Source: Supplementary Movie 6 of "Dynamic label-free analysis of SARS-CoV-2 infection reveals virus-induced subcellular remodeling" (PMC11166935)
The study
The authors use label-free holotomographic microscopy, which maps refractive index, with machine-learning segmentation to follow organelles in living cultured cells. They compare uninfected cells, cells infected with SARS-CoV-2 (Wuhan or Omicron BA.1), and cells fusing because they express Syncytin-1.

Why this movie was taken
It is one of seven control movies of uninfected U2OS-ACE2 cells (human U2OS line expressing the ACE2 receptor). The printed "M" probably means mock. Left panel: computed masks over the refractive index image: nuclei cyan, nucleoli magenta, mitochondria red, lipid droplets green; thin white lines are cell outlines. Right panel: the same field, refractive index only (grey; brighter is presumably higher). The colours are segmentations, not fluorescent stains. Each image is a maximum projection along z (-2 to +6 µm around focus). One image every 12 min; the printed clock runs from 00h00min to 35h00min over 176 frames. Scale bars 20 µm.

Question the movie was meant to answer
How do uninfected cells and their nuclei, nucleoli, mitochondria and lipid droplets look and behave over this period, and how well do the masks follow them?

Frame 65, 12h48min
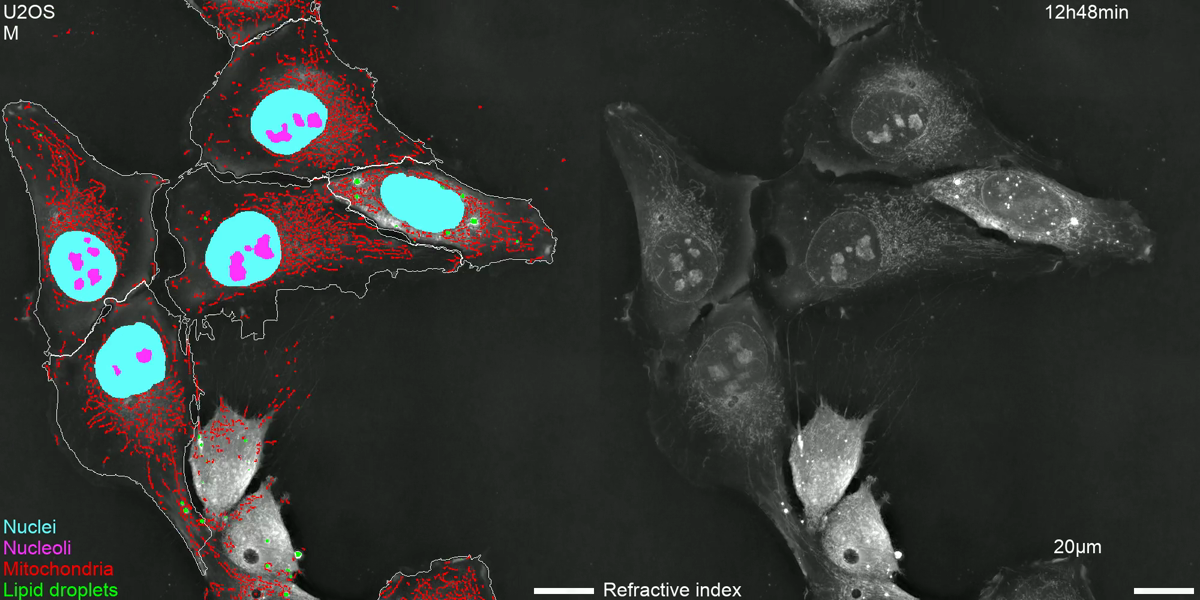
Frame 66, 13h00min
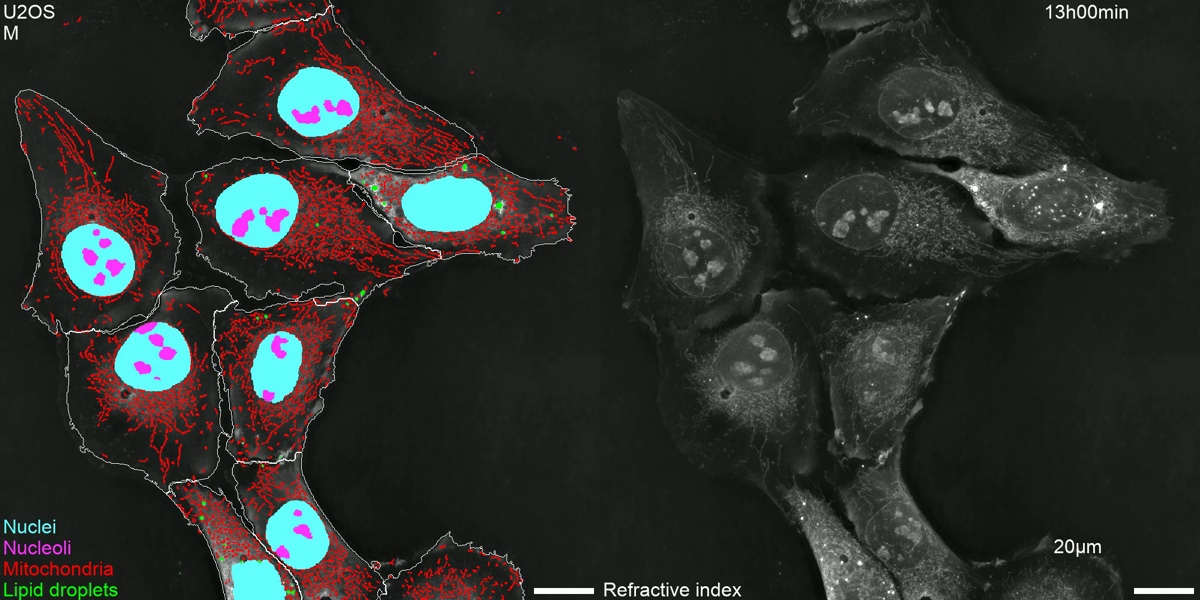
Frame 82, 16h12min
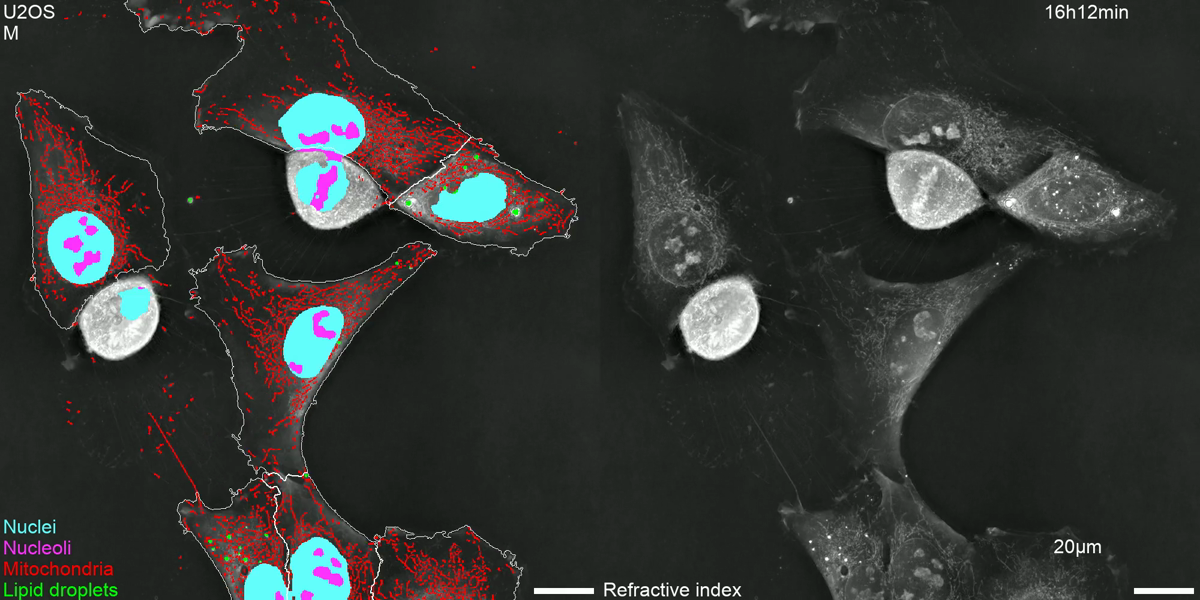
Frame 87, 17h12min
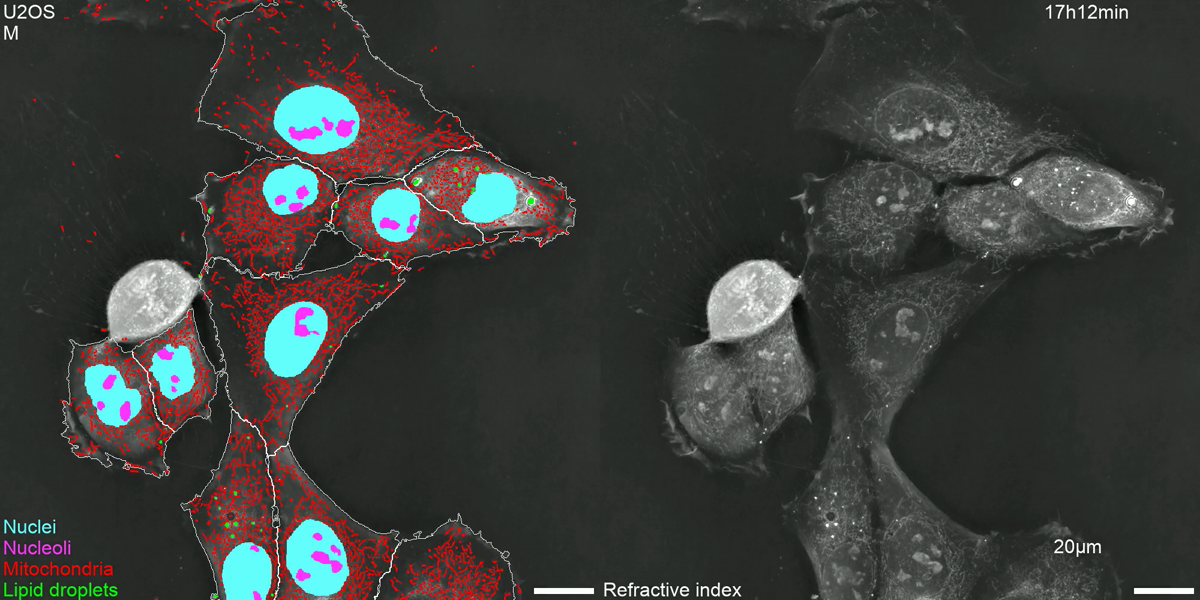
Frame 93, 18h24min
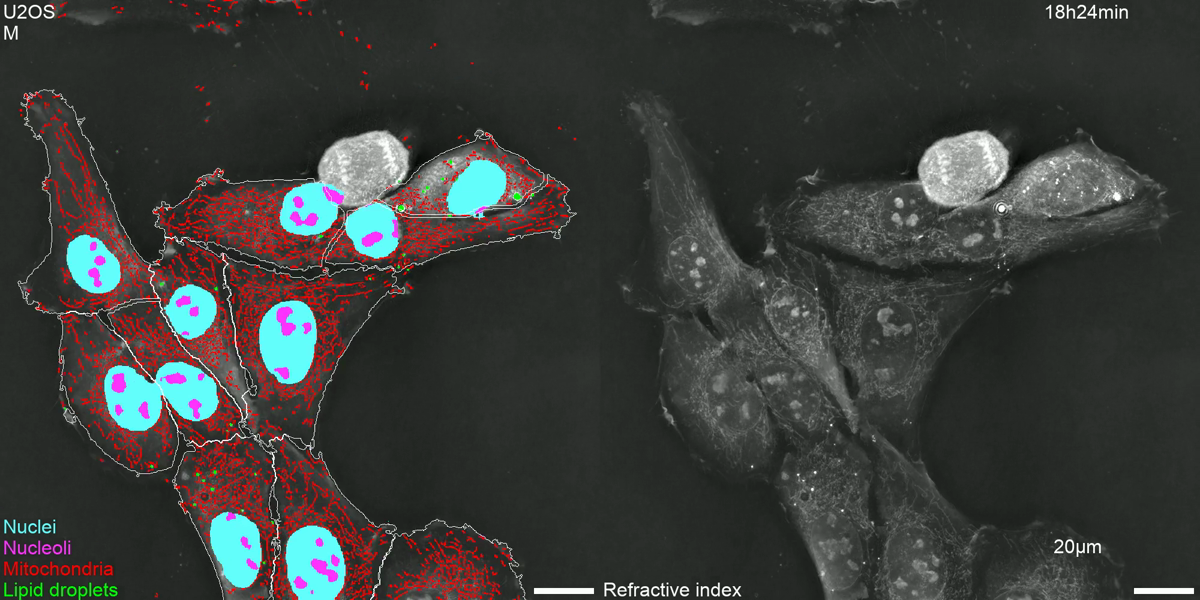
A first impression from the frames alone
A large vacuole survives mitosis and passes whole to one daughter. Seen: in two divisions the low-index vacuole is neither dispersed nor shared and ends in the lower daughter. Known: many organelles are fragmented or distributed in mitosis, and large endolysosomal compartments can segregate unequally. Inference: this is a non-random or merely positional asymmetric inheritance that makes sisters unlike at birth. Two events cannot show a side bias or a consequence for the daughters.

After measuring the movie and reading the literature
A large vacuole can pass to one daughter
In four divisions of uninfected human cells a single large watery vacuole was afterwards found whole in one daughter, whereas small vacuoles were lost from view in two others and a cell with two vacuoles gave one to each daughter, so no directed choice need be assumed.

What could not be tested comes first. Nothing here labels the vacuole, the centrosomes or the membrane, and the images are maximum projections every 12 min. Identity, cause and any bias between daughters are untested. I opened none of the comparison papers and not all source figures, and no calls remain.

What is seen: some uninfected U2OS-ACE2 cells carry a round low-index vacuole beside the nucleus. In the division near 12h36 it had grown from 2.7 to about 5.5 µm. It is visible in each frame through rounding, a metaphase-like stage and separation, and lies in the lower daughter. The last division of the movie is weaker: a 7 µm vacuole is invisible at frame 174, lies in one daughter at 175-176, and the film stops.

Across the main movie and Supplementary Movie 4 I tried to score seven single-vacuole divisions. The vacuole was whole in one daughter in four, lost from view in two and untestable at the frame edge in one. The claim is thus narrower than "survives mitosis": larger vacuoles can persist and then go to one cell. Some of these divisions may share a lineage, so they are not seven independent samples. Of five other movies opened, one repeats it clearly.

In the three with a visible metaphase-like frame the vacuole was on the receiver's side. One cell with two vacuoles gave one to each daughter. This agrees with allocation by position, but with a caution: both vacuoles first lay on one side of the chromosomes, and the plate turned before they parted. Only position close to cleavage could be decisive. One object that does not divide can go to only one cell, so four such outcomes say nothing about choice. I infer passive inheritance as the simplest account.

The larger vacuoles looked smaller in mitosis in three of three measured cases (5.3 to about 4.6; 7.0 to 5.5; 7.3 to 5.2 µm). Loss of fluid, shed fragments and projection bias are not separated. Later re-swelling was measured in one.

Sisters differ in this one content at birth, but no consequence was measured, and one daughter of the vacuole-free sister later formed new vacuoles.

The searched text of the source paper and its peer review file do not report this; Fig. 3 does not address it. By abstract, aggresomes go to one daughter in mammalian cells. This is a real, modest, label-free case of a known kind.

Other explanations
(1) Directed, non-random inheritance: about 7%. Not needed, and not tested; with one object per cell, four one-sided outcomes carry no evidence for or against choice. The one-each pair is a single case.

(2) Dissolution and re-formation: about 8% for the larger vacuoles. Event 1 is visible in every frame 59-65, and Movie 4 frames 133-136 are continuous. It is open for event 2 (blind frame 174), for Movie 4 frame 46 and for the two small vacuoles lost from view; a maximum projection can also hide a low-index object. New vacuoles can appear soon after division.

(3) Splitting, with unseen pieces in the sister: about 7%. Apparent diameter falls at mitosis (5.3 to about 4.6; 7.0 to 5.5; 7.3 to 5.2 µm). Lost fluid, shed fragments and projection bias in a rounded cell cannot be separated.

(4) Artefact or a gap between cells: about 3%. The object is round, travels with the cell and is enclosed by mitotic cytoplasm. Its core is not dark in round cells (core/ring 0.05 at frame 61, 0.65 at 64), attributed to projection through thick cytoplasm but not proved.

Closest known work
No comparison paper was opened (only the source paper was); the following rests on search-result abstracts. Nearest: PMC1750924, not opened: mammalian cells with aggresomes divide and the aggregate goes to one daughter. Same: one large inclusion inherited by one sister. Differs: protein aggregate at the microtubule organizing centre, not a low-index vacuole. PMC8836802, not opened: lysosomes unequally inherited in human neural stem cells; a population of lysosomes with Notch signalling, not one giant unlabelled vacuole. PMC12663461 and PMC5467175, not opened: polarized endosomes in asymmetric divisions; directed mechanisms not shown here. PMC10803372 and PMC6150535, not opened: PIKfyve-related vacuolation, a lead on identity only. No holotomography report of vacuole inheritance came up (one search). What is left as new is at most the label-free example in untreated U2OS-ACE2 cells.

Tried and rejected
Automatic dark-minimum detection also picked gaps and cell edges, so hand-seeded radial profiles were used; the first script printed nothing. The radial measure failed on Movie 4 frame 45 (1.3 µm, 19 rays); there the vacuole is seen by eye only. Sizes in the two-vacuole division were not measured. "Always the lower daughter" was rejected as a rule: the receiver is the left daughter in Movie 4 frames 45-56, and both daughters receive one in 231-239. Unscored as ambiguous: Movie 4 frames 193-202 and the many-vacuole cell of Movie 2.

